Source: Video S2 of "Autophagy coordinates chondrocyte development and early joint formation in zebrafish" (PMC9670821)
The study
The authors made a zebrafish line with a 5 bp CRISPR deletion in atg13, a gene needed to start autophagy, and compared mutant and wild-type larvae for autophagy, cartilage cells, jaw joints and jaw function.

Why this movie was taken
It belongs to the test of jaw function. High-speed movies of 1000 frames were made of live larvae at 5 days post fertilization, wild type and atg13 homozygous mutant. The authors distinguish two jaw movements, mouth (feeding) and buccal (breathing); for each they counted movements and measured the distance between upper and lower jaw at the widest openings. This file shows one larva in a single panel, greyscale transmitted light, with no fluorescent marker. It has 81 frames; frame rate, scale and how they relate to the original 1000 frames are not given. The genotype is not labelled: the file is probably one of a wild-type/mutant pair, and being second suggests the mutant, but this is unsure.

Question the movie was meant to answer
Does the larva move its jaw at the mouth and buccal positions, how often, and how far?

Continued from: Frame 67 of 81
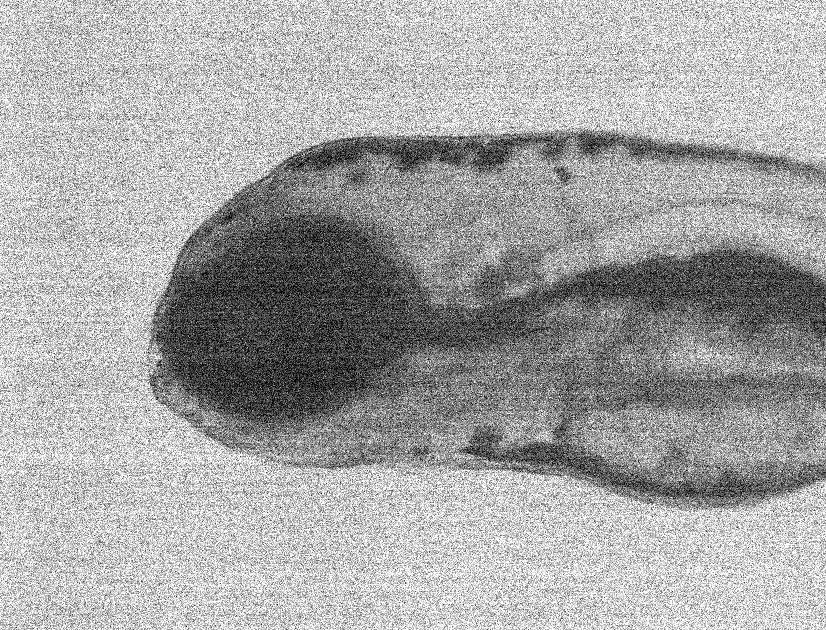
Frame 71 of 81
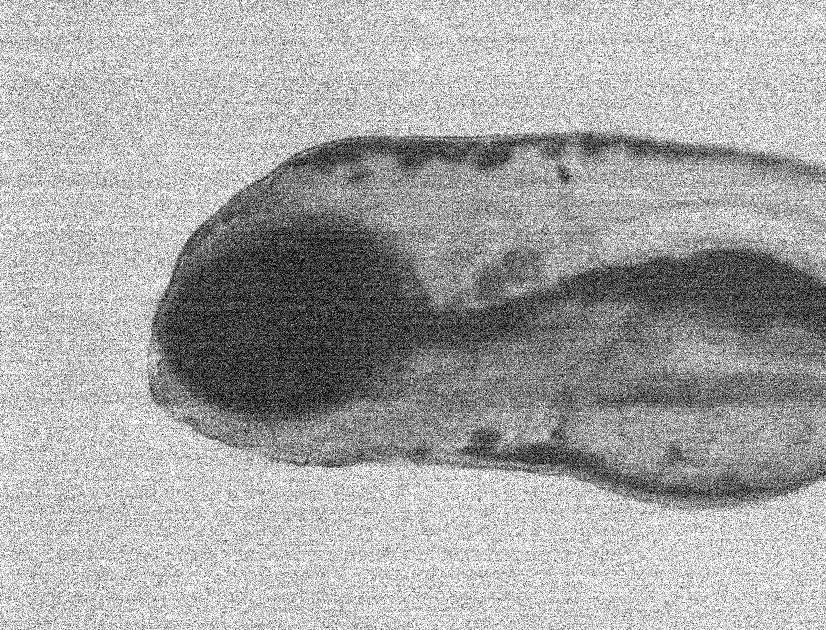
The larva rests its jaw, constricts its mouth floor, and then lets the jaw drop a little at frame 71. At frames 68 and 69 Meckel's cartilage stays raised, its tip tucked near the snout and the mouth floor full. At frame 70 the mouth is still shut, but the floor beneath the eye is drawn inward and the outline runs as an almost smooth slope past the region behind the eye, as at frames 12, 25, 40, 44 and 47.

At frame 71 the jaw tip sits slightly lower and blunter, and the region behind the eye is now drawn in. The pull again travels from the front of the floor toward the hyoid as the mouth opens, probably with the protractor hyoideus shortening first and the jaw following once the adductor mandibulae releases it.

This opening comes six frames after the one at 65, within the range of earlier intervals. Its gape is well under half that of the fuller strokes and may not be at its peak. The joint remains mobile, but genotype remains unresolved.

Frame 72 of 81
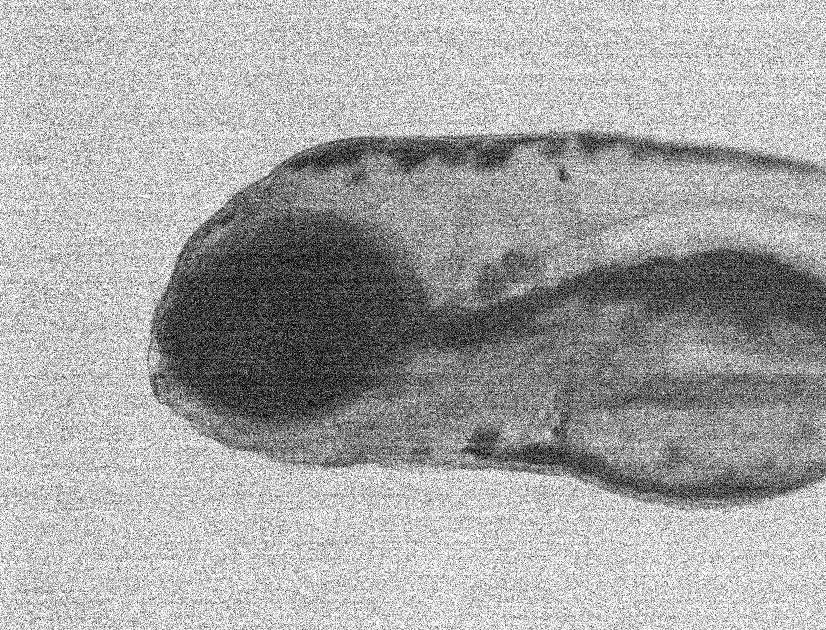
The larva closes the small frame 71 stroke at once. Meckel's cartilage has swung back up on the jaw joint, so the tip lies against the snout and the notch that separated them is gone. The flattened floor beneath the front of the eye has filled into a nearly smooth slope, while the eye and the pigment cells near the heart hold almost still. The adductor mandibulae is probably raising the jaw as the ventral openers relax.

The region behind the eye has returned to its resting outline, which includes a faint step. Only the floor under the eye remains very slightly drawn in, so any delay behind the jaw is small here.

With the mouth shut at frames 70 and 72, the opening at 71 was the visible part of a complete stroke, not just its beginning. It was as brief as the frame 56 stroke, so the joint still closes freely, though true peak gape may have been missed.

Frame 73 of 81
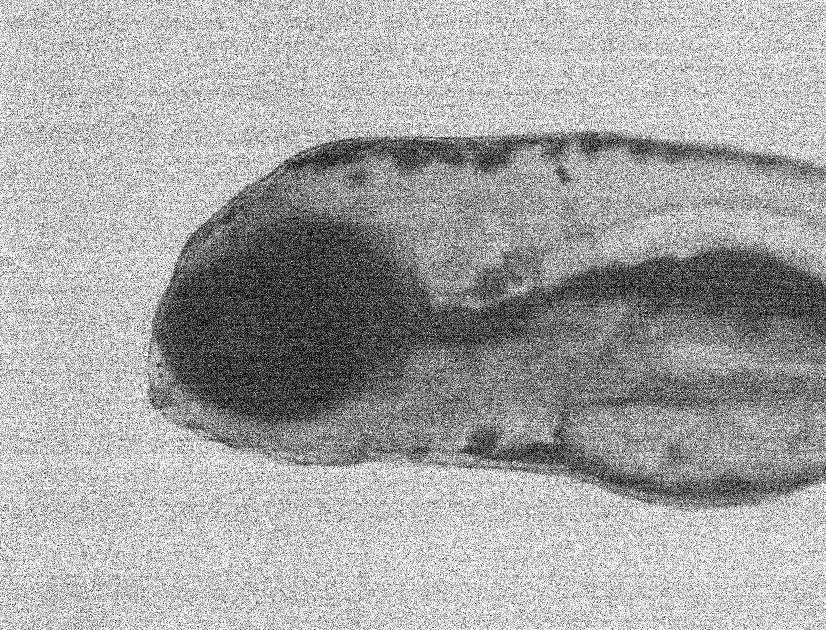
The larva reopens its mouth at frame 73, directly after the closure seen at frame 72. Meckel's cartilage has swung down on the jaw joint, leaving its tip as a blunt knob below the snout with pale lip or mouth-lining tissue between them. The floor beneath the front of the eye is drawn into a straighter, partly doubled line, while the eye and the pigment cells near the heart hold nearly still. The ventral muscles are probably shortening again: the region behind the eye, at rest in frame 72, is now pulled inward along with the floor ahead of it. This again shows hyoid region and jaw moving together, without any outward buccal expansion.

Only two frames separate this opening from the one at 71, as between frames 26 and 28. The hindbrain may be driving a paired stroke, or the frames may sample a faster rhythm too coarsely, so earlier, longer intervals cannot be trusted as true stroke periods.

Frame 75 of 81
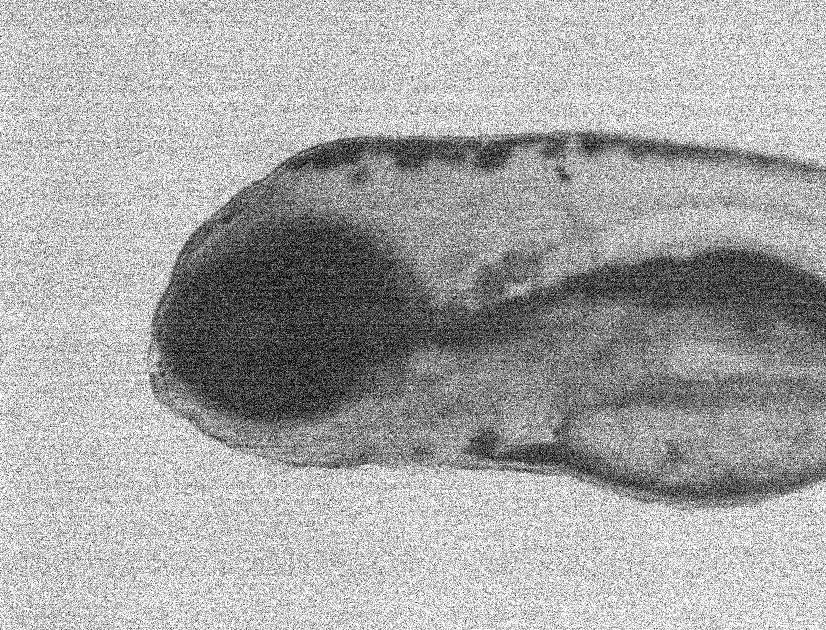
The larva closes the frame 73 stroke in a single frame step and keeps its mouth shut through frame 75. At frame 74 Meckel's cartilage is already up on the jaw joint, with the tip back against the snout, and the floor beneath and behind the eye has almost returned to its resting line. By frame 75 the floor is fully rounded, while the eye and the pigment cells near the heart stay nearly still. The adductor mandibulae is probably raising the jaw as the ventral openers relax.

The floor shows little delay this time, as after frame 65 and unlike after frames 28 and 56. The lag between jaw and floor therefore varies from stroke to stroke, or depends on how soon after closure each frame happens to fall.

Closure looks complete and as quick as before, so the joint shows no sign of slowing, and genotype remains unresolved.

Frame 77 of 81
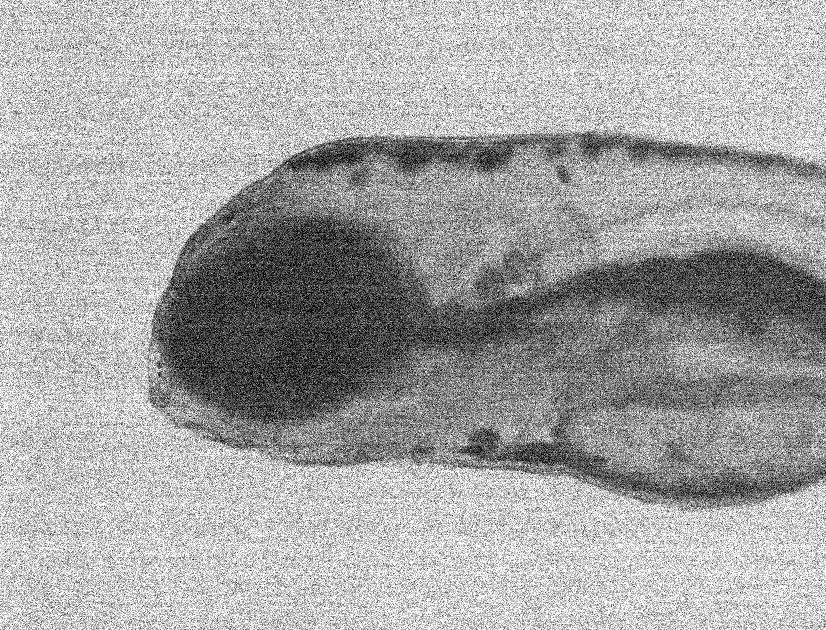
The larva constricts its mouth floor at frame 76 with the mouth still shut, and opens it at frame 77. At frame 76 the outline becomes an almost continuous curve because the floor beneath the eye is pulled inward by about 2% of the eye's height, while the tissue behind the eye stays out. The step that vanishes is part of the resting outline, so this is the start of a new stroke rather than the end of the last one. The same posture came one frame before the openings at 13, 26, 41, 45, 48 and 71.

At frame 77 the jaw tip has swung down on its joint. It stands out as a blunt knob with pale lip or mouth-lining tissue above it, and the drawn-in stretch now reaches behind the eye, while the eye stays put. The protractor hyoideus probably shortens first, constricting the floor, and the jaw follows.

The visible openings at frames 71, 73 and 77 are two and four frames apart, so pumping is frequent here but not evenly spaced as sampled. The joint remains mobile, which does not reveal genotype.

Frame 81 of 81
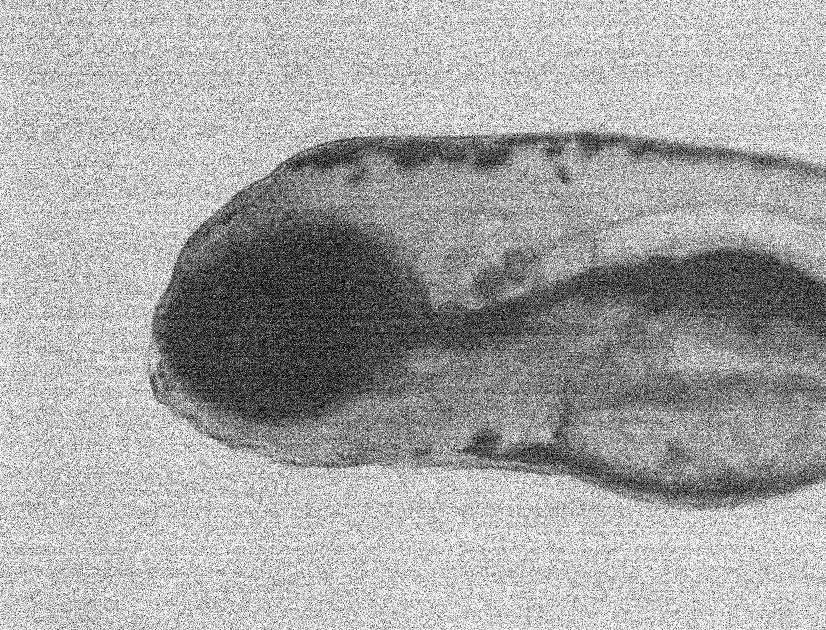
The larva fits in one more complete jaw stroke before the movie ends. Meckel's cartilage swings up to close the mouth at frame 78, drops again at frame 79, and is raised by frame 80, with the tip still tucked against the snout at frame 81. At frame 79 the tip again forms a low, blunt knob and the floor beneath and behind the eye is drawn in. At frames 78 and 80 the floor is still partly drawn in although the jaw is up, and at 81 it has nearly recovered, probably as the ventral openers relax after the adductor mandibulae has closed the jaw.

The openings at 77 and 79 repeat the two-frame spacing of 26 and 28 and of 71 and 73, so these may be paired strokes or a fast rhythm sampled too coarsely to time.

Across the movie, this larva makes sixteen clear small mouth openings and three slighter ones, with closure seen after each. A small inward movement of the mouth floor goes with them and sometimes comes first, but the floor never visibly expands. The jaw joint moves repeatedly without obvious catching. True rate, peak gape and any effect of losing Atg13 need calibrated footage and a genotyped sibling for comparison.

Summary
This 5-day larva pumps its mouth in small strokes, most like breathing, while the rest of its head stays still. In each stroke Meckel's cartilage swings down on the jaw joint, and the mouth floor beneath and behind the eye is drawn inward. The protractor hyoideus, which constricts the mouth cavity in larval zebrafish [PMC4601018], probably does both, and the adductor mandibulae probably raises the jaw again.

The jaw is partly lowered at frame 1. Clear openings follow at frames 3, 8, 13, 19, 26, 28, 34, 41, 45, 48, 52, 56, 65, 73, 77 and 79, sixteen in all, with slighter ones at 1, 61 and 71. The mouth usually shuts one frame later; after 34 it takes two. Visible spacing ranges from two to seven frames with no detectable regular period. At frames 12, 25, 37, 40, 44, 47, 70 and 76 the floor beneath the eye is drawn in while the mouth is still shut, and in all but 37 the jaw drops in the next frame. The mouth is closed at frame 81.

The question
The movie answers this partly. The larva does move its jaw at the mouth position: compare frames 8, 56 and 73 with frames 55, 72 and 81. In the clear openings the tip drops by roughly 5 to 8% of the eye's height. At the buccal position the floor moves inward by only about 1.5%, mostly with the mouth strokes or just before them. Frames 37 and 38 show the only such movement without a visible opening.

Nineteen openings in 81 frames is a minimum, because most strokes last a single frame and others could fall between frames. Without a frame rate or scale, true frequency and distance cannot be given. The companion clip of another larva shows fewer, wider gapes in short bursts with much larger floor movements, so this larva's strokes are small by comparison. Neither clip is labelled by genotype, so two larvae cannot show whether losing Atg13 changes jaw function.

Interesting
1. The mouth floor constricts before the jaw drops. Seven of the eight floor-first frames come directly before an opening, far more than chance would give, and the pull then spreads back behind the eye. One muscle could do both jobs, with the jaw released late, or the larva may expel water just before taking more in. Confidence: moderate for the order, low for the cause. Test: label Meckel's and ceratohyal cartilages, film faster, and add particles to follow water flow.

2. The floor often recovers slightly after the jaw closes, as at frames 29, 57 and 80, but not at 66. It could be hyoid muscles relaxing later, or passive recoil. Confidence: moderate for a small average lag, low for its meaning. Test: image calcium in jaw and hyoid muscles together.

3. Openings are spread through the clip, with two-frame pairs at 26/28, 71/73 and 77/79, whereas the companion larva's gapes are clustered. Both patterns, distributed and clustered, are known in larvae from 5 days on [PMC8265374]. The heart region meanwhile pulses steadily about every 2.6 frames as sampled, so coarse sampling need not hide a regular rhythm, though it could alias a fast one. Confidence: low that pairing is real. Test: analyse every frame of the original recordings from genotyped siblings.

